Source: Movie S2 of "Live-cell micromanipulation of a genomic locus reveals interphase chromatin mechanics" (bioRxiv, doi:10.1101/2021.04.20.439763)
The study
The authors attach magnetic nanoparticles (GFP-labelled ferritin, microinjected into the nucleus) to one genomic site in living human U-2 OS cells, an array of about 19,000 tetO sites on chromosome 1, and apply force with a micropillar that acts as a magnet only when an external magnet is in place.

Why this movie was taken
It is the repeated-force experiment on one cell. Magnet on for 100 s, off for 100 s, ten times, the last off period lasting about 1000 s. Single plane, every 5 s, about 3000 s in all. Gray: DNA (SiR-DNA), band-passed. Green: a spot drawn at the locus's centre of mass, not raw fluorescence. Top left: the cell, rotated to the force direction and drift-corrected; the pillar is the black object with a bright contour at the top. Top right: same field, apparently smoothed (available caption is cut off). Bottom: apparently a kymograph of the whole recording, time left to right; the thin orange line seems to mark the current frame. Moving the magnet sometimes disturbs focus. No scale bar or clock visible.

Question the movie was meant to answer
How do the locus and the surrounding DNA respond when a force is repeatedly switched on and off?

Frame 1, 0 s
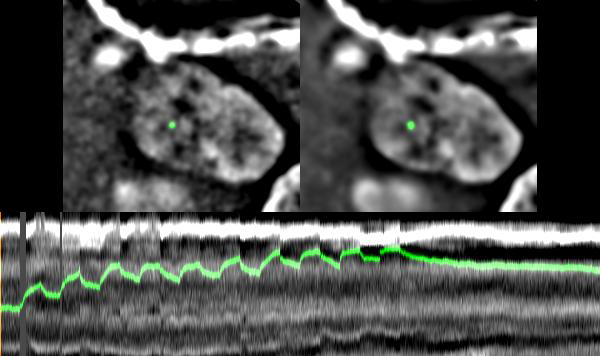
This is the interphase nucleus of a living human U-2 OS cell, in which chromosomes form a crowded polymer mesh of DNA, histones and bound proteins. Thermal and ATP-driven motion normally jostles each locus, while its own chain, neighbouring chromatin and perhaps attachments to nuclear structures restrain it. Here one site on chromosome 1, the tetO array, carries magnetic ferritin, so the pillar can pull it directly. Repeated pulls and releases test how far chromatin behaves as a solid-like gel that springs back, and how far as a viscous polymer liquid that flows and relaxes slowly.

The locus is still unforced. It lies in the nuclear interior, well away from the pillar-facing edge, and the kymograph trace stays almost level for roughly its first 100 s before its first climb. SiR-DNA shows uneven packing around it: dense patches, brighter chromatin along much of the far edge, probably heterochromatin at the lamina, and DNA-poor gaps that are probably nucleoli or interchromatin space, though band-passing exaggerates the contrast. Several gaps lie between the locus and the pillar, so its path may cross chromatin of varying density. The spot marks only the locus's centre, so it says nothing about the array's shape or compaction.

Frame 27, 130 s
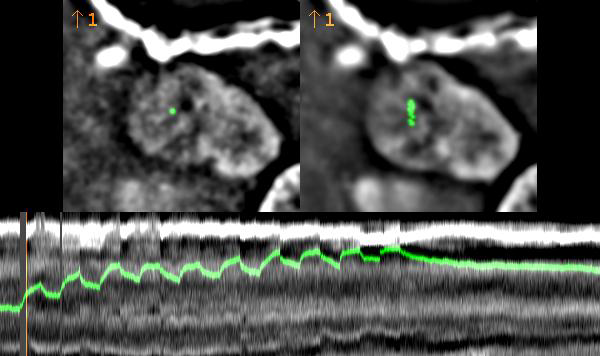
Once the magnet comes on, the tetO array is pulled toward the pillar, and the surrounding chromatin yields within seconds. Before that, thermal and active motion barely shifted the locus over 85 s. By 130 s, about half a minute into the first pull, it has crossed roughly one-seventh of the nucleus along the force direction, so the pull far exceeds its spontaneous motion.

The nuclear outline stays largely in place, and a DNA-poor gap that lay ahead of the locus now seems to lie beside it. So the locus is moving through the nucleus rather than with it, probably drawing out its chain and pushing past neighbours. The kymograph trace rises steeply, then flattens, though the pull should strengthen nearer the pillar. Resistance probably builds as more of the chain is recruited, as in a Rouse polymer, or as chromatin ahead obstructs it. The DNA image is missing at onset and its focus has shifted, so finer DNA changes are not interpretable.

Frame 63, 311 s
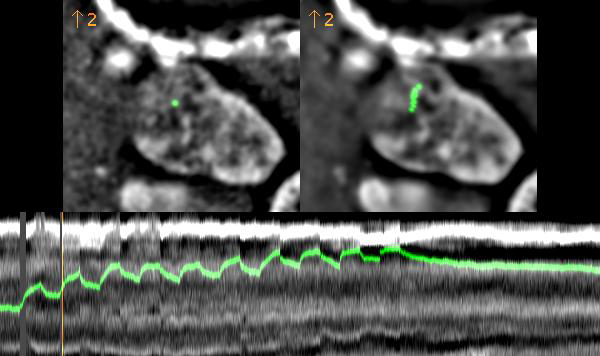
The released chromatin behaves like a viscoelastic polymer: it springs back, but only part of the way. During the rest of the first pull the tetO array kept creeping toward the pillar, more slowly than at onset. When the force stopped at about 200 s, the locus reversed, recoiling most in the first 30 to 50 s and then nearly stalling by 251 to 281 s. It recovered roughly 40% of its displacement on the kymograph trace.

With the magnet off, the recoil must come from stress stored in the chromatin, probably the stretched chromosome 1 chain and displaced neighbours. The unrecovered part could reflect slow relaxation of longer chain segments, as even a free Rouse chain would show after so short a wait, or contacts and entanglements that rearranged.

By 311 s, about 10 s into the second pull, the locus has already regained most of the lost ground, so the chromatin still yields readily. Focus shifts near 191 s make the apparent DNA changes unreliable.

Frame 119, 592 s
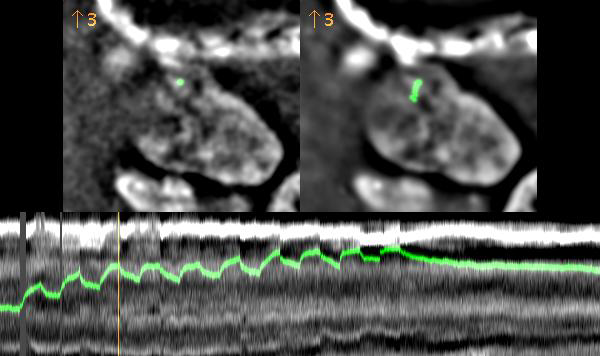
Chromatin ratchets the tetO array toward the pillar: each pull gains more ground than the following release gives back, but the net gain is shrinking. In the second pull the locus kept advancing to about 400 s. It then recoiled, mostly by 452 s and only slightly more by 497 s. It gave back roughly 60% of that pull's gain, against about 40% after the first.

The third pull was again fast at first, with most of the advance done by 547 s and only slow creep to 592 s, now near the pillar-facing periphery. Its peak exceeds the second by less than the second exceeded the first, although the pull should be stronger here. Stress left in the still-stretched chain may add to the restoring force; denser or lamina-tethered chromatin ahead could also resist.

A dense DNA patch has appeared beside the locus during this pull, where only moderately bright DNA was visible before. It could be chromatin gathered by the moving array, a pre-existing dense domain it has reached, or a focus effect. Chromatin deeper in the nucleus barely shifts with the magnet, so the fast response is local. The nuclear outline changes between 356 and 497 s do not follow the magnet and probably reflect focus.

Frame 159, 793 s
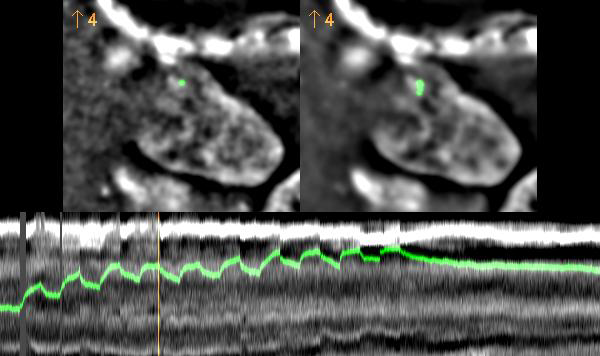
The chromatin is now responding almost reversibly: the fourth pull only restores the ground lost in the third release, so the ratchet gains almost nothing this cycle. After the magnet went off at about 600 s, the tetO array recoiled fast, with roughly two-thirds of its return done by 627 s, then slowly to 692 s. It gave back about 65% of the third pull's gain, continuing the rise from 40% and 60%. This suggests that more of each new displacement is stored elastically, probably in the already extended chromosome 1 chain.

The fourth pull returned the locus to its third peak by 727 s, and it barely advanced through 793 s. A free Rouse chain under steady force should still have had about a third of its stroke to make after 50 s, so this plateau hints at a tether or dense chromatin near the periphery. The dense DNA patch that appeared in the third pull is a candidate: it lies beside the stopping point and stayed nearly in place while the locus slid inward past it and came back. That also means the patch was not simply carried along with the array. Nothing here shows that it does the holding. The rounder nucleus at 627 s is probably a focus effect.

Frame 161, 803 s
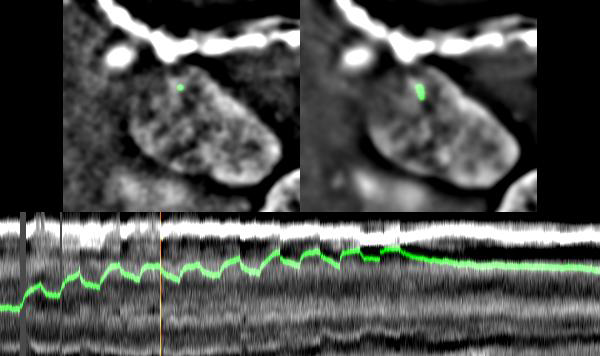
The chromatin is starting its fourth recoil: with the pillar's pull gone, tension stored during the plateau draws the tetO array back into the nucleus. The locus barely moved from 793 to 798 s, then by 803 s, with the magnet-on label gone, it had stepped away from the pillar. That first step is already about a third of the return the kymograph trace shows for this off period.

The deeper chromatin and the far edge of the nucleus did not shift back with it, so the locus is again moving through the nucleus. The plateau was therefore a loaded balance and the array had not stuck near the periphery. The recoil cannot tell whether a barrier or chain tension stopped the advance, since either would allow it. The fullest and quickest recoil probably comes first from short chain segments and nearby chromatin, with longer segments following.

The rounder outline and altered DNA texture appeared together with a sharper pillar contour, so they probably reflect focus, which may also bias the step's size. The moment of release within a 5 s frame also affects it.

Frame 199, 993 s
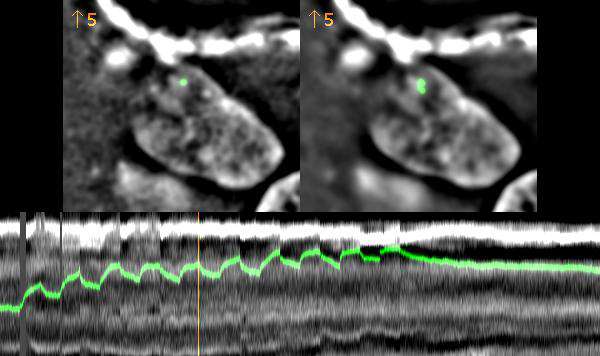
The chromatin has gone round a nearly closed loop: the tetO array recoiled as far as in the previous release, and the fifth pull then put it back at its earlier peak. Recoil slowed progressively, with about two-thirds complete by 833 s and almost none left after 868 s. On the kymograph, the third and fourth troughs lie close together, as do the third, fourth and fifth peaks, so the ratchet has paused.

The reload was faster than the recoil. By 928 s the locus had regained about 80% of the lost ground, then crept slowly to 993 s. Such repeatability fits elastic stretching of an already extended chain, probably through a path cleared by earlier pulls. The stop near the same peak still hints at resistance near the periphery, but the slow creep argues against a rigid one.

The smoothed panel holds one image through each magnet phase, so it is probably a phase average. There the far nuclear edge barely differs between off and on, supporting a local response. Altered DNA texture beside the locus may be focus.

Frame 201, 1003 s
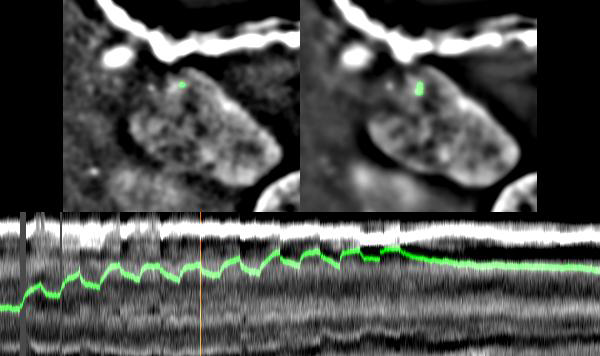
The chromatin is starting its fifth recoil, again with no sign that the tetO array had stuck at its advanced position. The locus held still from 993 to 998 s, balanced between the pillar's pull and the chromatin's restoring tension. By 1003 s, with the magnet-on label gone, it had stepped back into the nucleus by roughly a quarter of the return the kymograph shows for this off period. Neither the deeper chromatin nor the far nuclear edge retreated with it, so this is again motion within the nucleus.

The step is smaller than the one at 803 s, about half to two-thirds of its size. That need not mean a stiffer or slower chain, because one frame samples the recoil at a time that depends on exactly when the pull ended within 5 s. Both releases do share a prompt start, probably because short chain segments and nearby chromatin relax first. The simultaneous change in DNA texture, outline and pillar contour probably reflects focus, which limits the step's precision further.

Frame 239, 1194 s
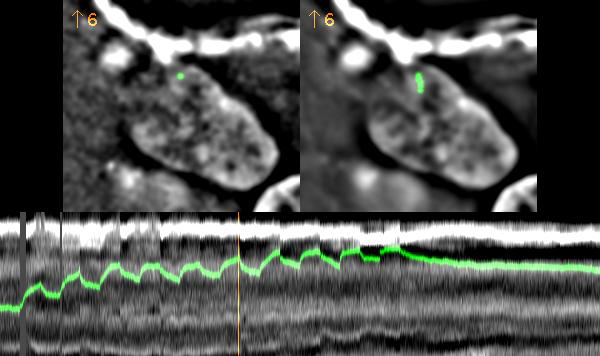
The chromatin has started to give ground again: the sixth pull carries the tetO array beyond the peak where the third to fifth pulls all stopped. Recoil from the fifth release was mostly over by 1033 s and had stalled by 1069 to 1099 s. On the kymograph it returned roughly 70% of the fifth pull's gain, whereas the fourth release had returned nearly all of it.

The reload again had a fast phase, with about two-thirds of the advance done by 1129 s, but this time the locus kept creeping to 1194 s instead of levelling off. The earlier stopping point was therefore a resistance that could yield. Perhaps contacts or entanglements slowly rearranged, or longer segments of the chain were drawn out; a stronger pull nearer the pillar may also help.

Part of the new ground is not motion through chromatin. Since the fifth peak, DNA deeper in the same lobe and the far edge behind the locus have crept slowly toward the pillar, by roughly a third of the peak's advance, without jumping at magnet onset. The nucleus is probably reshaping slowly, or its optical section is drifting. Most of the advance still belongs to the locus. The altered DNA texture around it could be focus, so it cannot identify what gave way.

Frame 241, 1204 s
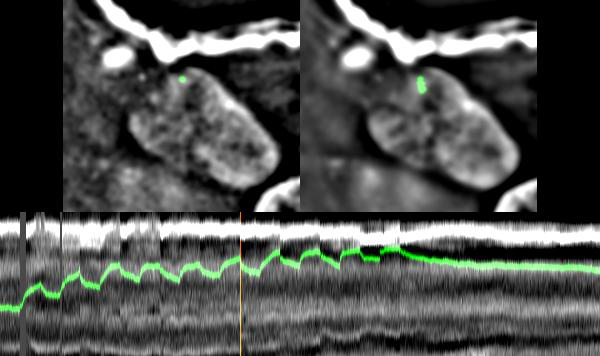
The chromatin has begun its sixth recoil, pulling the tetO array back from its farthest position yet. Up to 1199 s the locus held its ground or was still creeping very slightly. By 1204 s, with the magnet-on label gone, it had stepped back by roughly a quarter of this phase's coming return, as at 1003 s and a little less than the third seen at 803 s. The fast elastic part has therefore survived the extra advance, probably because short segments of the chromosome 1 chain still relax first.

The kymograph's sixth trough lies only slightly nearer the pillar than the fifth, so most of the new ground will be given back. The resistance that yielded during the sixth pull thus seems to have allowed mainly recoverable stretch, with little lasting rearrangement.

The far nuclear edge and deeper chromatin do not retreat, but the pillar-facing edge also appears farther from the pillar. The envelope there may be relaxing with the locus, although the accompanying focus change could produce the same appearance.

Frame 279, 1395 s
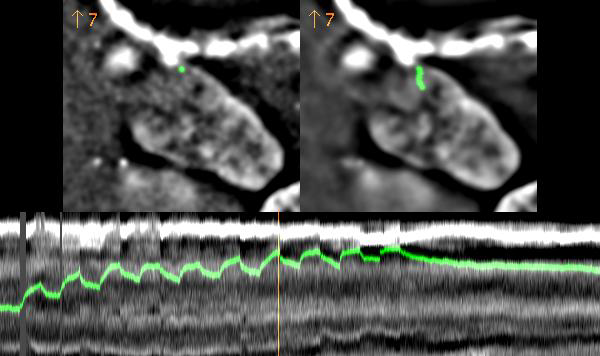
The chromatin gave back most of the sixth pull's gain, then yielded further than ever, letting the seventh pull carry the tetO array to the pillar-facing nuclear edge. After 1204 s the locus recoiled mostly by 1234 s and had nearly stalled from 1269 to 1299 s, returning roughly 85% of the sixth gain. This supports mainly recoverable stretch in that cycle.

The reload had a different shape. Only about half the advance was done by 1329 s, most of the rest came by 1365 s, and creep continued to 1395 s. Resistance that stopped the third to fifth pulls therefore no longer holds the locus back, perhaps because repeated loading rearranged contacts or drew out longer chain segments; a stronger force near the pillar could do the same.

The nucleus tapers toward the pillar at the locus, so chromatin may now be pressing on the lamina and envelope, although focus changes could contribute. The far edge and deeper chromatin do not jump with the pull, but over the cycle they crept toward the pillar by roughly a third to two-thirds as much as the locus's peak advanced. Some of the new record is therefore slow movement of this whole lobe, and only the remainder is yielding around the array.

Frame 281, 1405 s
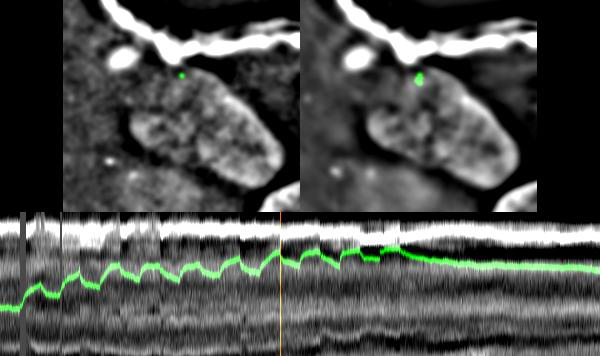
The chromatin has begun its seventh recoil, and this first step is the largest yet. The tetO array held steady at the pillar-facing edge from 1395 to 1400 s. By 1405 s, with the magnet-on label gone, it had jumped back by nearly half of the return the kymograph shows for this off period, against a quarter to a third at 803, 1003 and 1204 s. The seventh pull may have stored more quickly released stress, in the stretched chain, in chromatin compressed against the periphery, or in a bent lamina and envelope. However, one frame cannot establish this: a release falling earlier within the 5 s interval would also give a larger step.

The tapered nuclear tip now looks blunter and lies farther from the pillar, as an elastic envelope would if unloaded. The pillar contour and DNA texture changed in the same frame, so focus could explain this and inflate the step. The far edge and deeper chromatin show no matching retreat.

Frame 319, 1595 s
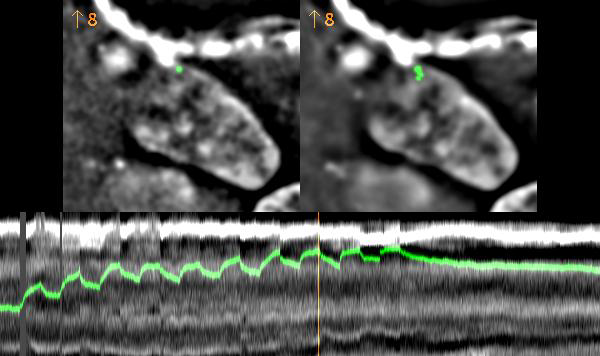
The chromatin yielded quickly to the eighth pull, but the tetO array only regained its seventh peak at the pillar-facing nuclear edge, so the ratchet has paused again. After the large step at 1405 s, the locus stood still for one frame, so by 1410 s it had recoiled no further than after earlier releases and the big step was largely a matter of timing. About 70% of the recoil was complete by 1435 s. It then kept drifting inward to 1500 s without clearly stalling, consistent with longer chain segments or neighbouring chromatin relaxing slowly after the fast release.

About 85% of the reload was complete by 1530 s, compared with only half at the same stage of the seventh pull, and just slight creep followed. Probably the seventh pull had already opened the path or extended the chain, so this stroke mostly reloaded elastic stretch. The new limit is plausibly the lamina and envelope, or balance with chain tension; a matching peak cannot separate these.

The far edge does not advance abruptly with the locus. It has nevertheless crept toward the pillar through both magnet phases, together with deeper DNA in this lobe, and the DNA-poor gap beneath the nucleus has widened by 1595 s. Slow reshaping of the nucleus is likely, with focus drift as the alternative.

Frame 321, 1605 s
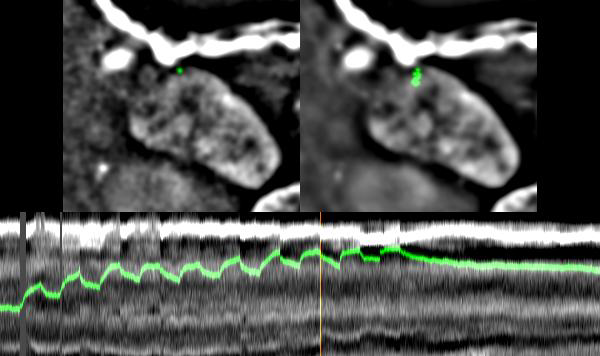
The chromatin has begun its eighth recoil, with only a slight first movement. The tetO array held still at the pillar-facing edge from 1595 to 1600 s. By 1605 s, with the magnet-on label gone, it had moved inward by only about a tenth of the return the kymograph shows for this off period, against nearly half at 1405 s. A single 5 s frame cannot show whether the chain itself is releasing more slowly, because the pull may have ended late within it. A brief hold of the array at the periphery would look the same.

The nuclear tip has blunted and the DNA edge has drawn back further than the locus, which now sits at its faint rim. The array may be held at the envelope or protrude in a thin, DNA-poor bulge. However, the internal DNA texture and pillar contour changed together, so a focus shift could produce this mismatch and distort the step.

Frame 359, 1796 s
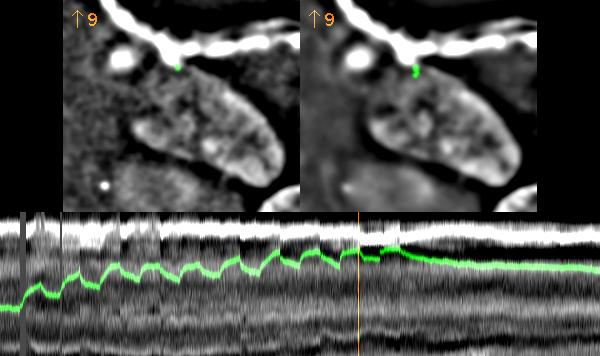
The chromatin finished its eighth recoil more slowly than usual, then let the ninth pull snap the tetO array back to the pillar-facing nuclear edge. After barely moving at 1605 s, the locus made a quarter of its return in the next 5 s. It then moved inward at a low, nearly steady rate to about 1690 s, with only 60% done after 50 s, and slowed further to 1701 s. It gave back all of the eighth gain, ending deep within the DNA signal, so any hold at the envelope was brief. The slow part probably reflects longer chain segments or displaced neighbours relaxing against viscous drag, although focus changes near the edge could distort the curve.

Reloading was much faster, and faster than in any earlier cycle: over half of the advance came within the first frame, by 1706 s, over 80% by 1731 s, and almost none after 1766 s. A stronger force near the pillar and an already opened path could both contribute. The peak barely exceeds the seventh and eighth, so the locus is cycling almost reversibly below a limit, plausibly the envelope confined by the nearby pillar.

Neither the far edge nor the deeper chromatin jumped forward at magnet onset. Both continue to creep toward the pillar through on and off phases, which points to slow reshaping or focus drift over a direct response to this pull.

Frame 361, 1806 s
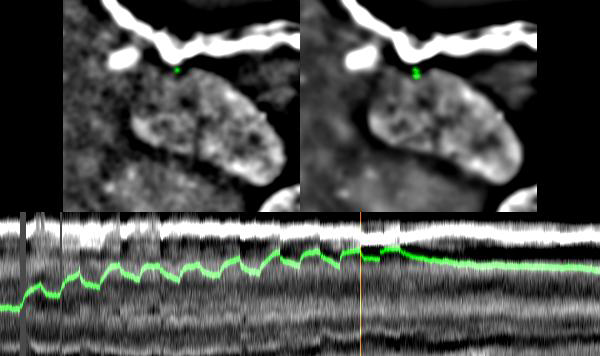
The chromatin has begun its ninth recoil, but it will return far less ground than after the eighth pull. The tetO array held still at its peak from 1796 to 1801 s. By 1806 s, with the magnet-on label gone, it had moved slightly inward, by roughly a quarter of the return the kymograph shows for this off period. The trace soon levels off after giving back only about half of the ninth gain, so the nearly reversible cycling of the previous loop does not continue.

The locus now sits in a DNA-poor notch at the pillar-facing edge, with the DNA boundary drawn back on either side. The array may be held at the lamina or envelope, or remain in a thin, DNA-poor protrusion while the bulk chromatin retracts. However, the DNA texture and pillar contour changed together, and the contour stays altered through this off phase, so a focus shift could create the notch and bias the apparent recoil. The far edge barely moves, so the response is still mainly local.

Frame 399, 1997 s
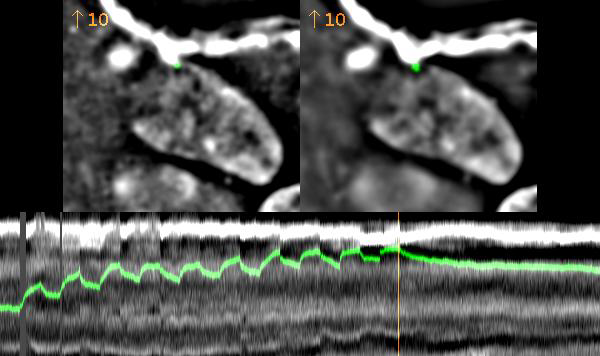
The chromatin held on to about half of the ninth gain, then reloaded almost at once, and the tenth pull has pressed the tetO array against the pillar-facing edge, slightly beyond its previous peak. The ninth recoil was over by 1836 s and barely changed to 1901 s, unlike the slow, continuing eighth release. The locus stayed in its DNA-poor notch throughout, which fits temporary retention at the lamina or envelope, although the altered focus lasted just as long.

Once the magnet was back on, about three-quarters of the advance came within the first frame, by 1906 s, and more than 95% by 1931 s, with very little creep afterwards. Such a fast stop is unlike a free chain, which would keep extending. The limit is plausibly an envelope confined by the pillar, balanced by tension in the extended chromosome 1 chain.

By 1967 to 1997 s DNA again reaches the locus at a tapered tip. Neighbouring chromatin may be following the array into a deformed envelope, but the pillar contour changed too, so focus could explain this. Neither the far edge nor the deeper chromatin jumped forward when the pull began.

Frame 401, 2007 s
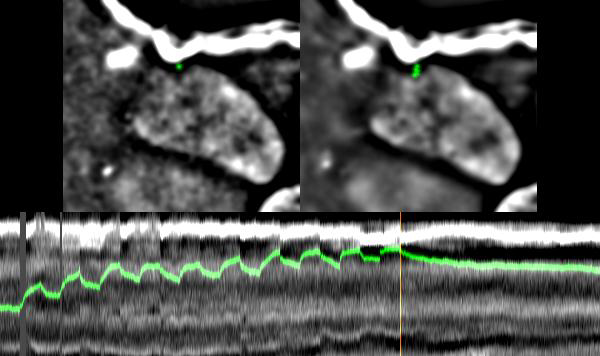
The chromatin has begun its tenth and final recoil, and like the eighth it lets go gently. The tetO array held at its peak through 2002 s, then moved only slightly inward by 2007 s, with the magnet-on label gone. That is roughly a tenth of the return the kymograph shows for this long off period. The trace falls fastest over about the first 100 s, then keeps sinking slowly for several hundred more, so much of the stress will relax far more slowly than earlier 100 s releases could show. This fits progressively longer chain segments relaxing, as in a Rouse polymer. Even so, the trace ends well short of its starting level, with roughly a third of the total displacement recovered.

The DNA edge retreated further than the locus, which now lies just outside it, again facing a notch. A thin, DNA-poor protrusion or brief retention at the envelope could explain this, but the pillar contour and DNA texture changed in the same frame, so focus may too. The far edge shows no clear matching retreat.

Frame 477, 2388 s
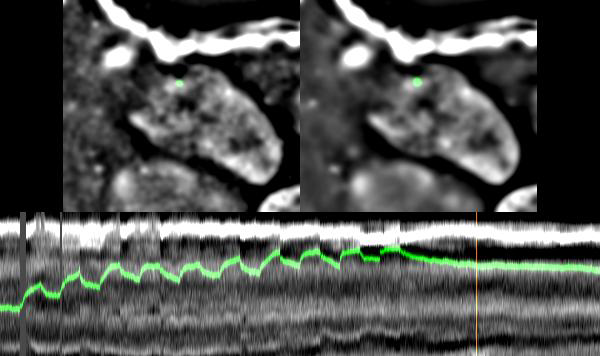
The released chromatin is relaxing more and more slowly, drawing the tetO array back from the pillar-facing edge without a clear stall. Of the locus's return by 2388 s, nearly half came by 2072 s and about 60% by 2132 s; the rest was slow creep. Such a broad spread of times fits a polymer whose short segments relax first and longer ones later, after about 1900 s of repeated loading. A single elastic spring would have finished sooner. Still, nearly 400 s without force has recovered only about a quarter of the total displacement, so rearranged contacts or entanglements may also contribute.

The locus is back inside the DNA signal, so any hold at the envelope was temporary. It has returned to roughly where a dense DNA patch stood beside it in the third to sixth cycles, and a dense patch flanks it again, with a DNA-poor notch left toward the pillar. The patch is therefore more likely a domain it has come back to than chromatin dragged out and back.

The deeper chromatin in this lobe does not recoil with the locus. It creeps slightly the other way, toward the pillar, by up to about a tenth of the locus's total displacement. This is slow reshaping or focus drift, and it hides part of the locus's recoil relative to its surroundings.

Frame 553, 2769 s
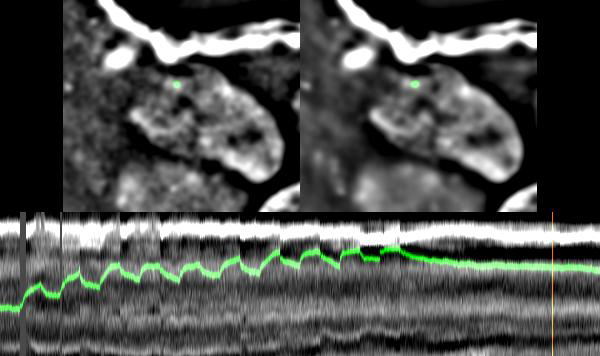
The chromatin has almost stopped giving back stored stress, and only a faint creep still draws the tetO array inward. Over these 380 s the locus retreated by only 2 to 3% of its total displacement, a few times its frame-to-frame jitter, after standing still or edging slightly outward until about 2500 s. After about 770 s without force, roughly 30% has been recovered. Such a long tail fits progressively longer segments of the chromosome 1 chain relaxing. An ideal Rouse chain pulled with constant force on this schedule would also remain displaced, but would have recovered about half by now. The missing part need not be permanent, yet the shortfall leaves room for contacts or entanglements that rearranged, or for the slow drift of this lobe toward the pillar.

The dense DNA patch beside the locus and the notch facing the pillar both persist while the pillar contour is now nearly steady. This makes focus a weaker explanation than before and favours a lasting local arrangement. Deeper DNA texture fluctuates, with little further net shift toward or away from the pillar, and the far edge now stays in place.

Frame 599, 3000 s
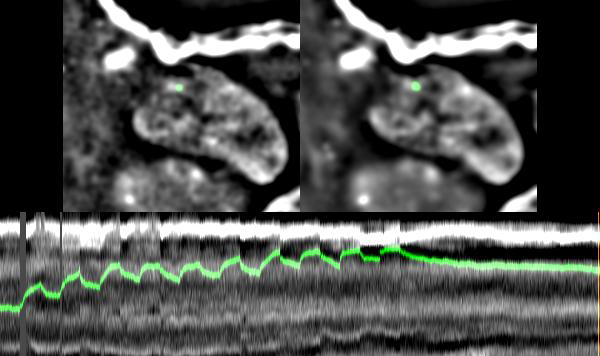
The locus has not clearly settled when the recording ends, although chromatin relaxation is now hard to separate from movement of the nucleus. The tetO array barely moved until about 2925 s, within its jitter, then shifted slightly inward by 3000 s. The nearby nuclear lobe became rounder over the same last minute, so this late shift may partly reflect nuclear reshaping or focus and not recoil. After about 1000 s without force, roughly 35% of the total displacement has been recovered.

Across the ten cycles, the locus yielded to every pull within seconds and recoiled on every release, first quickly and then more slowly. A Rouse-like chain, recruiting longer segments of chromosome 1 with time, explains this general shape; other work reports that a pulled locus advances as roughly the square root of time (PMC12706471). It does not explain everything: an ideal chain would have recovered slightly over half by now, and would not have stopped early in the fourth, eighth and tenth pulls. Neighbouring chromatin or the nuclear periphery probably adds resistance.

Deeper chromatin did not follow individual pulls. After about 900 s, however, chromatin in the locus's lobe and its far edge crept toward the pillar and stayed there. Measured against that chromatin, the locus has recovered nearer half of its displacement. The dense patch and the notch toward the pillar persist.

